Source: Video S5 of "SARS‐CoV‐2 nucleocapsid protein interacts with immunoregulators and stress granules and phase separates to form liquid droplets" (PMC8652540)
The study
The authors look for the proteins that NCAP binds in A549 human lung cancer cells, and study how NCAP relates to stress granules (cytoplasmic RNA-protein foci) and how the purified protein behaves when mixed with RNA. G3BP1, a stress granule nucleating protein, serves as a control.

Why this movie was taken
It is the control for the NCAP droplet movies. There are no cells here: recombinant RFP-tagged G3BP1, purified from bacteria, was mixed with total RNA from arsenite-treated A549 cells (assay recipe: 50 µM protein, 0.05 µg/µL RNA) to form droplets, and placed as a drop on a glass-bottom dish. Red is RFP-G3BP1. Single panel, fluorescence. The methods give one image every 0.5 s, for 5 or 20 min, for droplet movies; which duration applies here, the playback sampling and the scale are not stated, and some frames in the file are repeats.

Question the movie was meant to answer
How do RFP-G3BP1 droplets behave over time, in position, shape, size and contact with one another?

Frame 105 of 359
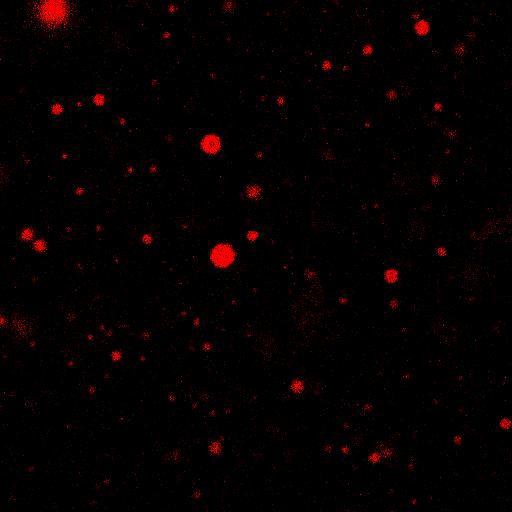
RFP-G3BP1 has already demixed with RNA into a dispersed population of condensates: compact, bright bodies hold concentrated protein, while the surrounding solution is nearly dark. From other work, G3BP1 dimerizes through its NTF2-like domain and also carries an RRM and disordered, RGG-containing regions [PMC10824102 for the dimer and domains], so dimers bridging many RNA strands can build a network that separates from solution. In stressed cells, mRNA released from polysomes drives G3BP1 to nucleate stress granules. Here there are no cells, so no translation or cytoskeleton should shape the droplets. G3BP1 may not be alone, though: the paper's GFP-NCAP droplet movie shows these same droplets frame for frame, so this is probably one channel of a mixed sample, unless the second signal is bleed-through. RNA is unlabelled, so its presence inside is inferred.

The larger in-focus droplets are nearly circular, as surface tension would make a liquid, although roundness alone does not prove fluidity. Sizes range from a few large bodies to many specks, consistent with uneven growth or earlier fusion, and the hazy ones probably lie outside the focal plane. One large droplet has a centre dimmed to about two thirds of its rim, too deep for noise and probably a small protein-poor pocket. Two neighbours at the left edge sit almost touching yet remain distinct. The test is whether such droplets drift, meet, fuse and round up.

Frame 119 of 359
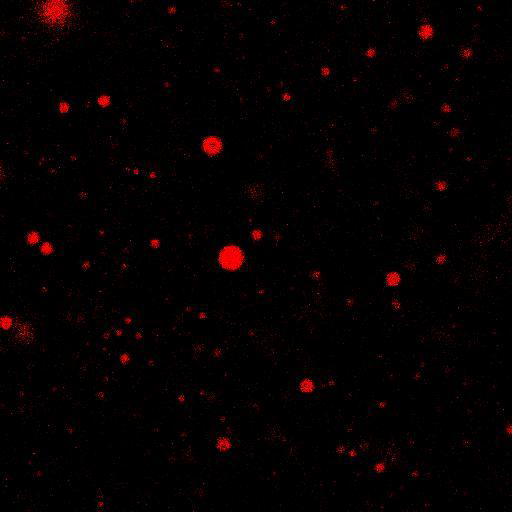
The G3BP1 condensates are being carried through the solution, not growing or merging. Most drift the same way, toward the right, as expected for bodies suspended in a slowly flowing drop. The largest shifts by about a third of its diameter, while the ring-like droplet above it barely moves, perhaps because it lies at a different depth or closer to the glass. The droplet between these two fades to a haze, most likely leaving the focal plane rather than dissolving.

The close pair at the left travels together, its gap widening slightly and then narrowing, without a lasting bridge or fusion. Such jitter fits Brownian motion on top of flow. Being near is evidently not enough; the droplets may not have truly touched. Large droplets keep their size and roundness, so no coarsening is evident.

The dim centre persists and sharpens as its droplet moves, making noise unlikely and a protein-poor pocket more plausible, though slight refocusing could also reveal it.

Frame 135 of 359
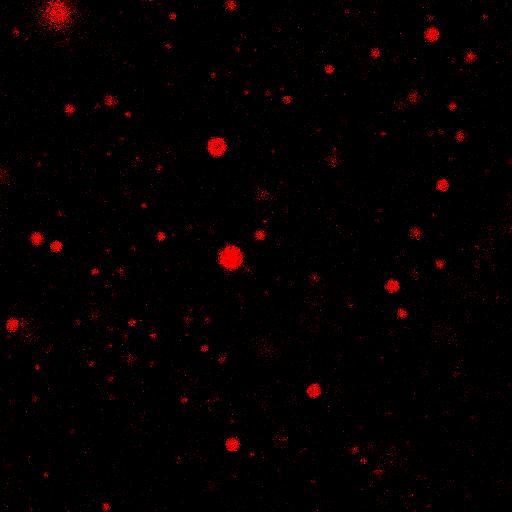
The G3BP1 condensates keep drifting as separate bodies, but no longer as one stream. Many medium droplets still move rightward, while the largest, which had been moving earlier, now stays almost in place. It may have settled near or onto the glass, where flow is slow and adhesion possible; its large size also damps Brownian motion.

The close pair at the left edge separates early in the interval and then holds a wider gap, both partners still round. This supports the earlier reading that they were never joined: no bridge stretches or breaks between them. The small droplet beside the largest one likewise stays distinct. With no clear contact, fusion remains untested rather than ruled out.

Several droplets brighten or fade, probably by crossing the focal plane, while the large in-focus ones keep their size, so coarsening is not detectable. The ring-like droplet's dim centre persists, its depth flickering from moment to moment but still roughly a fifth to a quarter below the rim at most times. No other large body nearby shows such a dip, which strengthens the case for a small protein-poor pocket inside an otherwise protein-rich droplet.

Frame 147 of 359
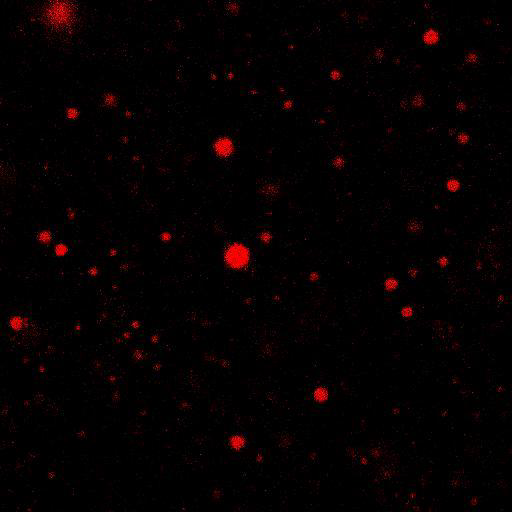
The G3BP1 condensates are still carried as separate bodies, and the shared rightward drift now takes in the largest droplet too. It advances by nearly a quarter of its diameter, so my suggestion that it had adhered to the glass looks wrong; it was probably slowed only briefly by uneven flow. The ring-like droplet above it also moves right, by more than a third of its diameter, so neither is firmly anchored. A few droplets on the right lag or drift differently, consistent with Brownian motion and depth-dependent flow.

The close pair at the left travels together and turns slightly about its shared midpoint while its spacing stays nearly constant. Local shear or independent jitter could do this without a bond, and no bridge forms. No droplet visibly fuses or grows, so liquidity remains untested.

The dim centre of the ring-like droplet stays clear at first, then fills in from about frame 140, just as the droplet's bright section begins to narrow. A small pocket near the droplet's equator would vanish this way when the droplet starts to slide out of the focal plane, so its loss does not argue against a real pocket. Smaller droplets sharpen or dim, probably by changing depth.

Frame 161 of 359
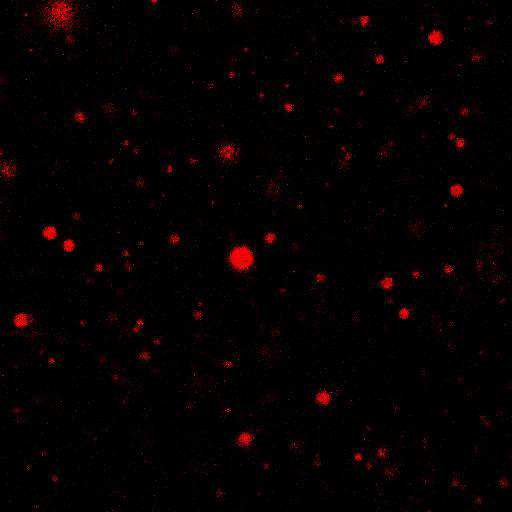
Two small G3BP1 condensates make the movie's first clear contact here: below and to the left of the largest body, a pair of similar droplets draws together, and by the end their edges meet in a dumbbell with a narrow waist. A liquid pair should next lose the waist and round up; overlap at different depths remains possible, but both are in focus.

Elsewhere the condensates drift as separate bodies while some change depth. The ring-like droplet above the largest one turns from a sharp disc into a dimmer, hazy-edged spot in the second half of the interval: its bright section narrows by about a fifth while a faint halo keeps its extent. That fits an optical section sliding off the droplet's equator better than dissolution. Its neighbour stays crisp, which argues against refocusing of the whole field and against the ring-like droplet being fixed to the glass.

Most droplets still drift rightward, including the largest, but a few at mid-right move slightly left, suggesting uneven flow plus Brownian motion. The left-hand pair travels together, its gap widening slightly, with no bridge. At the far left, a droplet has a faint, intermittent dim shoulder on one side, which may be a small droplet in contact or one overlapping at another depth.

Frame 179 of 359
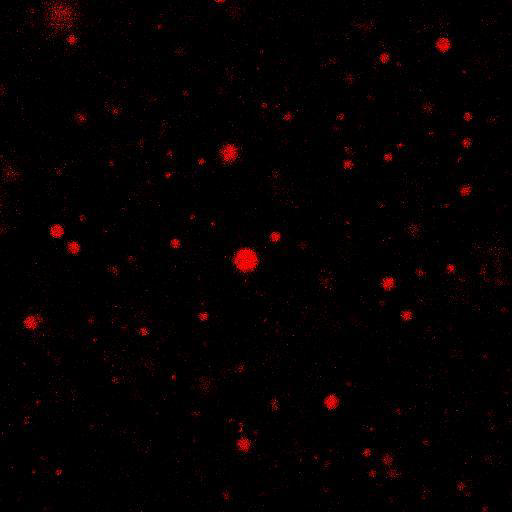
The two touching G3BP1 condensates below and to the left of the largest body now coalesce, as liquid droplets would. Their waist fills within a few frames of contact, an oval replaces the dumbbell, and by about frame 168 one nearly round droplet remains between the former centres. It dims briefly, probably by changing depth, then returns with about the combined area and fluorescence of both partners, nearly twice that of the larger one. Defocus of one partner would not add its material to the other, so fusion is the best reading, and surface tension the likely driver of the rounding.

The ring-like droplet above the largest body comes back into focus, regaining a compact, brighter core while moving hardly at all sideways, so it changed depth rather than dissolved. No dim centre is evident, but its section is still narrower than at first, so a pocket near its equator could be missed.

Rightward drift continues, uneven from droplet to droplet; the largest moves about a fifth of its diameter. The left-hand pair turns further about its midpoint, mostly late in the interval, with almost unchanged spacing and no bridge. The far-left droplet's dim shoulder moves along with it, favouring contact over chance overlap. A tiny neighbour beside an upper-right droplet draws away before it fades, so it left focus rather than being absorbed.

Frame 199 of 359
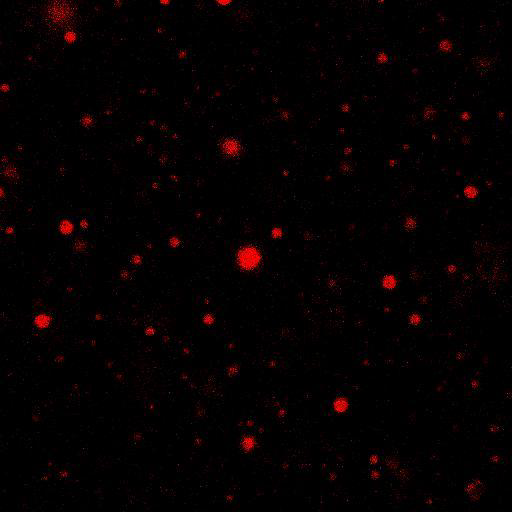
The G3BP1 condensates are mainly changing depth as they drift, which shows how disappearance can mimic fusion. In the left-hand pair, the lower partner dims, partly recovers and then fades to a broad haze, while the upper one keeps its size. Absorption should enlarge the survivor, so the fading partner has most likely left the focal plane. A small third droplet sharpens beside the upper partner and moves nearer, but a dark gap remains.

Drift is still uneven: the upper partner and a large lower-right droplet move right by more than half their diameters, the largest by only about an eighth, and a few at the top slip slightly left.

The far-left droplet's dim shoulder is no longer distinct as its body brightens again after a brief dimming. That rapid recovery fits refocusing or rotation better than coalescence, and no neck resolves. Near the lower-right corner, several dim lobes travel together around a darker middle and close into a ring about as wide as the largest droplet. They may be touching droplets that do not fuse, or a large droplet riddled with protein-poor pockets and only partly in the focal plane.

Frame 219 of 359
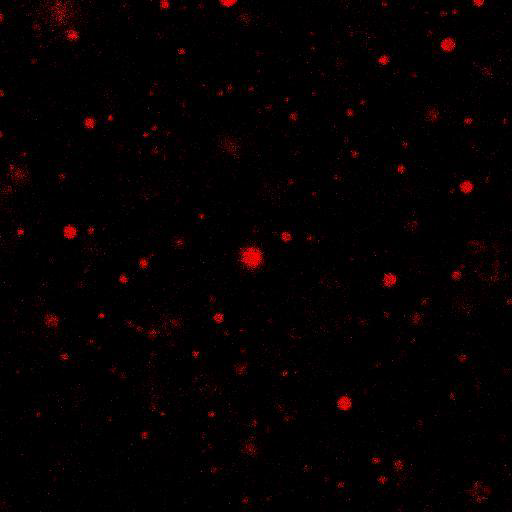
The G3BP1 condensates are still moving through the depth of the drop, some leaving the focal plane as others enter it. The ring-like droplet above the largest one fades steadily to a broad haze for a second time with almost no sideways shift, and the far-left droplet and one near the bottom fade similarly. The largest body joins them: its bright section narrows by about a tenth and its edge softens. Meanwhile an upper-right droplet and several small ones sharpen. Opposite changes at once argue against bleaching or a stage shift. Dissolution feeding larger neighbours is also unlikely, since no neighbour clearly grows.

The far-left droplet's dim shoulder reappears before the droplet fades, so the two bodies had not coalesced. The small droplet beside the upper partner of the left-hand pair stays separate, its gap slightly wider, and two small droplets between that pair and the largest body also move apart.

Rightward drift continues at its earlier pace for most droplets, although the largest barely moves and a few at the right slip left, so flow still varies from place to place. The lobed ring near the lower-right corner stays together without rounding into one smooth droplet. No new fusion is visible.

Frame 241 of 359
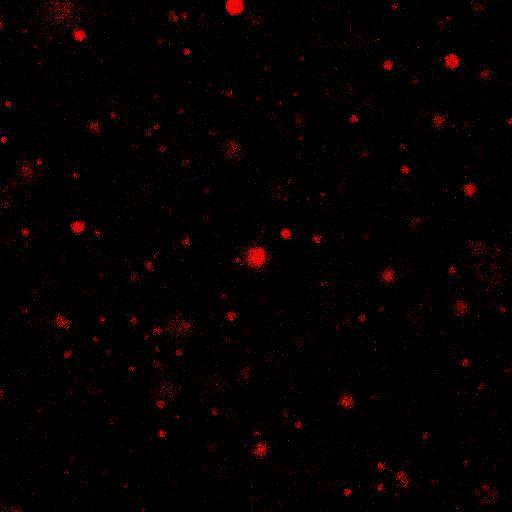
The G3BP1 condensates keep cycling through the focal plane, and one earlier fader now returns. The hazy droplet near the bottom regains a bright, compact core while drifting right, as expected for a body that changed depth rather than dissolved. The droplet above the largest body recovers only slightly, the largest body's own bright section narrows a little further, and two formerly crisp droplets at lower right become dimmer and more diffuse.

Rightward drift continues at the left and centre, where the largest moves by about a quarter of its apparent diameter, but at the right it is weaker and motion is mainly downward in the field. An upper-right droplet moves about its own diameter downward, fastest at first, so local flow probably varies across the drop.

The two small droplets between the left-hand pair and the largest body reverse their separation and steadily approach, yet a gap remains as the lower one fades. The pair's upper partner and its small neighbour move apart, then back. A speck overlaps a wide haze between them and the bottom droplet, but without a neck or rounding-up, overlap at different depths is likelier than fusion.

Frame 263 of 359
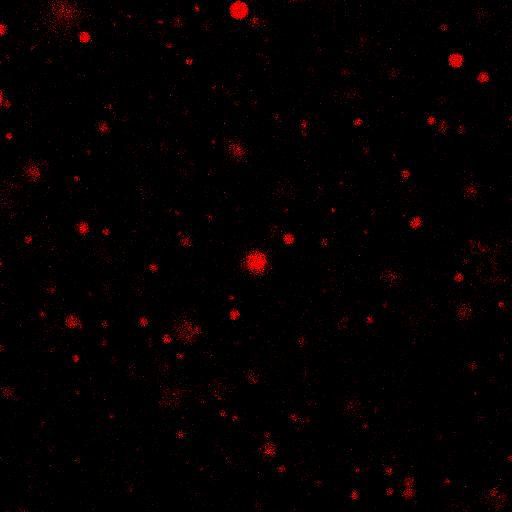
The G3BP1 condensates keep exchanging positions through the drop's depth, and the upper partner of the left-hand pair shows the reversibility best: it fades midway, then regains its compact core. Its small neighbour moves away meanwhile, so no fusion explains the change. At the right, one formerly crisp droplet blurs as a hazy one nearby sharpens, and the droplet above the largest body partly recovers, again favouring individual depth changes over bleaching or dissolution.

A faint speck at the edge of the largest droplet dims gradually without moving inward, so it more likely left focus than was absorbed. The host's own section fluctuates slightly with depth, so an addition this small would be undetectable.

At lower right, one hazy body ends as two closely stacked ones. Overlapping droplets coming into focus are likelier than fission, which surface tension opposes. The speck over the wide haze travels with it without merging, which slightly favours association, though shared flow would do the same. Rightward drift persists at the left and bottom, while the largest moves slightly downward in the field.

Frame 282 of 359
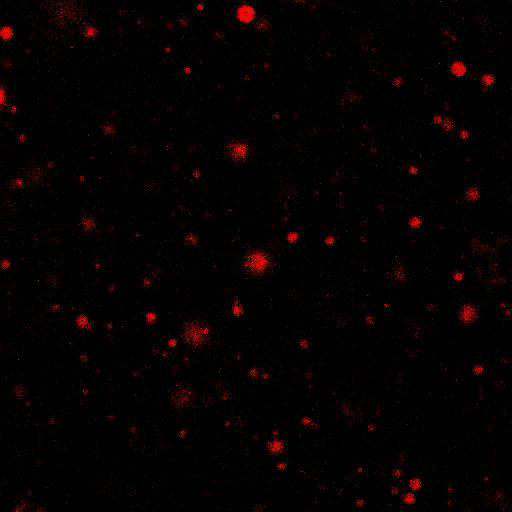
The G3BP1 condensates now give another contact test. Below the largest body, a small droplet steadily closes on its bigger neighbour, and the two end as one pear-shaped outline. They may be touching, perhaps at the start of fusion, but overlap at different depths would look the same. A liquid pair should next widen its neck and round up, as the earlier pair between frames 161 and 168 did; that has not happened yet. To the left of the largest body, a speck overlaps another droplet for a few frames and then stands clear of it again, so an overlapping outline alone is weak evidence for fusion.

At lower right, the two stacked droplets move apart into separate round bodies with a dark gap. This supports the earlier reading of neighbours or overlap rather than a fused body. The speck on the wide haze keeps travelling with it, making association somewhat likelier, still without merging.

Depth exchange continues: a hazy droplet at the right becomes compact and bright, while the left-hand pair's upper partner dims again and the largest body blurs slightly. Rightward drift persists at the left and centre, but two mid-right droplets barely move, consistent with flow that varies across the drop.

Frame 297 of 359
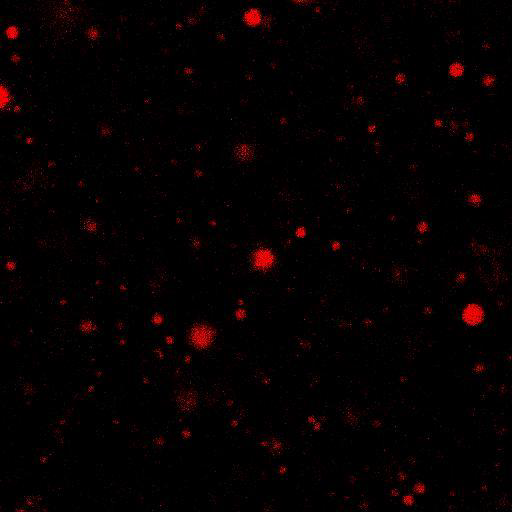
One pair of G3BP1 condensates fails the contact test raised last time: the pear-shaped outline below the largest body resolves into two round droplets with a dark gap. The pair that met near frame 161 widened its neck and rounded up; this one did not, so overlap at different depths or brief, non-fusing proximity is likelier than the start of coalescence.

The wide hazy droplet nearby becomes brighter and more compact in the second half, and its speck stops being distinct. Absorption is possible, but the host probably just came into focus and now masks the speck; so small an addition would hardly enlarge it.

The large droplet at right likewise becomes crisp and bright without visibly absorbing a neighbour, while the largest body sharpens and the one above it fades. These opposite changes again fit independent movement in depth. Rightward drift continues at the left and centre, but an upper-right droplet slips slightly left. Two droplets right of the largest body turn relative to each other at nearly constant spacing, consistent with local shear or Brownian motion.

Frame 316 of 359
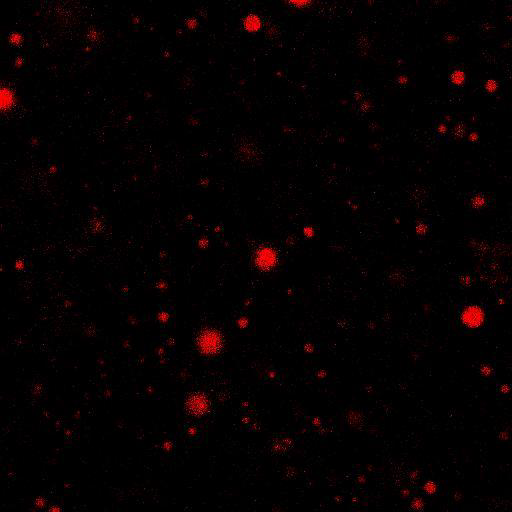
The G3BP1 condensates are still mostly separate bodies in a slow flow that varies clearly across the drop. Those along the top shift mainly downward in the field, those at the left and bottom move right, and the largest body and the big droplet at right barely move. A uniform stage shift cannot produce this; shear or weak convection, perhaps from evaporation, probably does.

Below the largest body, the small droplet and its bigger neighbour keep drawing apart, which further weakens any reading of fusion there. Beneath the big droplet at right, a small droplet touches a larger one, makes it lopsided for a few frames, and a single rounder, brighter body follows. This could be fusion, though a depth change would also brighten it.

Of the two droplets right of the largest body, the farther one vanishes early while well separated, and its partner does not grow, so it most likely left focus. A wide haze gradually becomes a bright, compact body as the droplet above the largest one fades further, again opposite depth changes. A speck beside the far-left droplet, which is entering the field, fades in place across a clear dark gap, so it left focus rather than being absorbed. The speck on the nearby wide droplet has not reappeared, leaving absorption or masking unresolved.

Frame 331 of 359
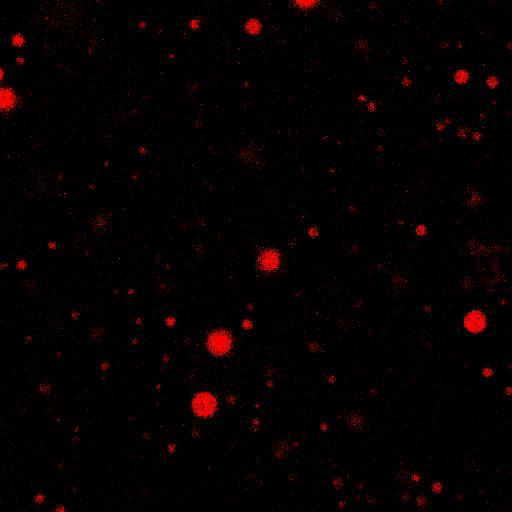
The G3BP1 condensates keep moving through the drop's depth. The two big droplets below the largest body both become bright, sharp-edged discs, the upper one early and the lower one more gradually. Their bright sections also widen, by about a tenth and nearly a third, as expected when the focal plane moves from a droplet's cap toward its equator; no neighbour large enough to supply that growth disappears. Both now look wider than the so-called largest body, whose section has shrunk by about a sixth since the first frame I described. As the lower one sharpens, a dim spot appears inside it, about a fifth below the rim. The equally large upper one lacks it, so it is probably a small protein-poor pocket rather than a display effect.

A small droplet beneath the lower one dims while still clearly separate, which fits loss of focus better than absorption. At the right, a compact droplet blurs to haze, again an opposite change.

The upper big droplet moves right by about two fifths of its diameter and narrows the gap to a slower small neighbour, but dark solution still separates them. That neighbour and the speck above it also draw closer, as expected if flow or Brownian motion sets their spacing. The speck formerly on the upper big droplet has not reappeared, which leaves absorption possible but unproven. The big droplet at right now moves slightly downward, so it is not anchored to the glass.

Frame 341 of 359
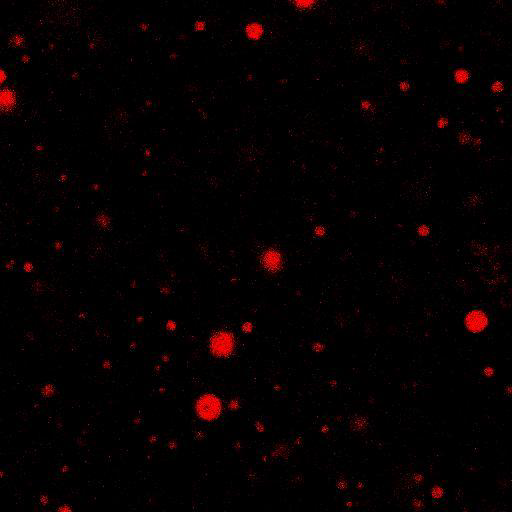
Two small G3BP1 condensates at upper right go through the steps expected of liquid fusion. They touch as a dumbbell with a narrow waist, the waist fills to give a capsule, and the capsule shortens until, by the end, one compact, brighter body lies between the former centres, only about a quarter longer than wide. Its area stays close to that of the touching pair, so material was combined rather than lost. Surface tension is the likely driver, and rounding that lasts about ten frames shows that these droplets can flow.

The pair to its left is different: one partner keeps its compact form while the other spreads into a dim haze that still lies beside it, so that partner left focus and nothing fused. A third pair, to the right of and slightly below the lower big droplet, comes into contact and ends as a two-lobed body, a possible fusion not yet rounded.

The large condensates do not coalesce. The lower of the two big ones below the largest body drifts right, and its small neighbour sharpens and comes slightly closer, but a gap persists. Its dim centre deepens a little, supporting a protein-poor pocket. The upper one's small neighbour keeps its size while the speck above it fades, which fits defocus better than absorption.

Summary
Purified RFP-G3BP1 has demixed with RNA into protein-rich droplets in protein-poor solution. From other work, G3BP1 dimers bridge RNA strands into a network that separates from solution; RNA is unlabelled here. The paper's GFP-NCAP droplet movie shows the same droplets frame for frame, and its merged movie combines the two, so this is probably one channel of a mixed sample rather than G3BP1 alone. Without cells, motion should come from flow, gravity and Brownian motion. Elapsed time is unknown, so I give frame numbers.

By frame 105, round droplets of many sizes are present. Through frame 341 most drift rightward, at similar typical speed but unevenly across the drop. The largest moves about two of its diameters, while its bright section narrows by about a quarter as it slides out of focus. The droplet above it blurs (161), recovers (179), fades (219), partly recovers (263) and is nearly lost by 341, while others sharpen; this fits individual depth changes better than bleaching or dissolution. Two small pairs fuse: one touches near frame 160 and is a single round droplet by about 168, with the combined fluorescence of both once refocused; another passes from dumbbell to capsule to a nearly round body between frames 331 and 341. A pear-shaped contact (282) instead resolves into two droplets (297).

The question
The movie answers most of this. Position: droplets drift with uneven flow and change depth (105 to 341). Shape: in-focus larger droplets stay nearly round, and fusing small pairs lose their waist and round up within about ten frames. Size: fusion enlarges a few small droplets, but the large ones show no growth that focus cannot explain. Contact: most close neighbours separate, overlap or leave focus, while at least two small pairs coalesce. Without depth information overlap cannot be excluded absolutely, but neck filling, rounding and retained material make it unlikely. Small droplets therefore behave as liquids; no large pair was seen to meet. Because the NCAP movie shows the same droplets, it cannot serve as an independent comparison, and this movie is a doubtful G3BP1-only control.

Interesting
First, a faint irregular patch near the right edge stays in almost the same place from frame 161 to 341 while droplets drift past. It could be condensate or protein adsorbed to the glass, or a less fluid aggregate. I am confident that it persists, but unsure of its nature. Z-stacks, passivated glass and FRAP would test this.

Second, two large droplets show dim centres (105 to 139, and 327 onward), about a fifth to a third below the rim. The dips are also present, and deeper, in the NCAP movie, while equally large neighbours lack them. They are probably pockets poor in protein, visible only when the focal plane crosses them; whether they hold RNA or plain solution is unknown. Confidence is moderate to high that they are real. A lobed ring near the lower-right corner (about 189 to 241) may be a pocketed droplet or a cluster that does not fuse. Labelled RNA, a soluble dye and z-stacks would help.

Third, the large upper-left droplet fades nearly in place from frame 105 to 341, while large droplets elsewhere come into focus later. Sedimentation may contribute, but repeated refocusing of other droplets points also to flow. Confidence is low to moderate. Tracking depth against droplet size in a sealed chamber would separate settling from evaporation-driven convection.

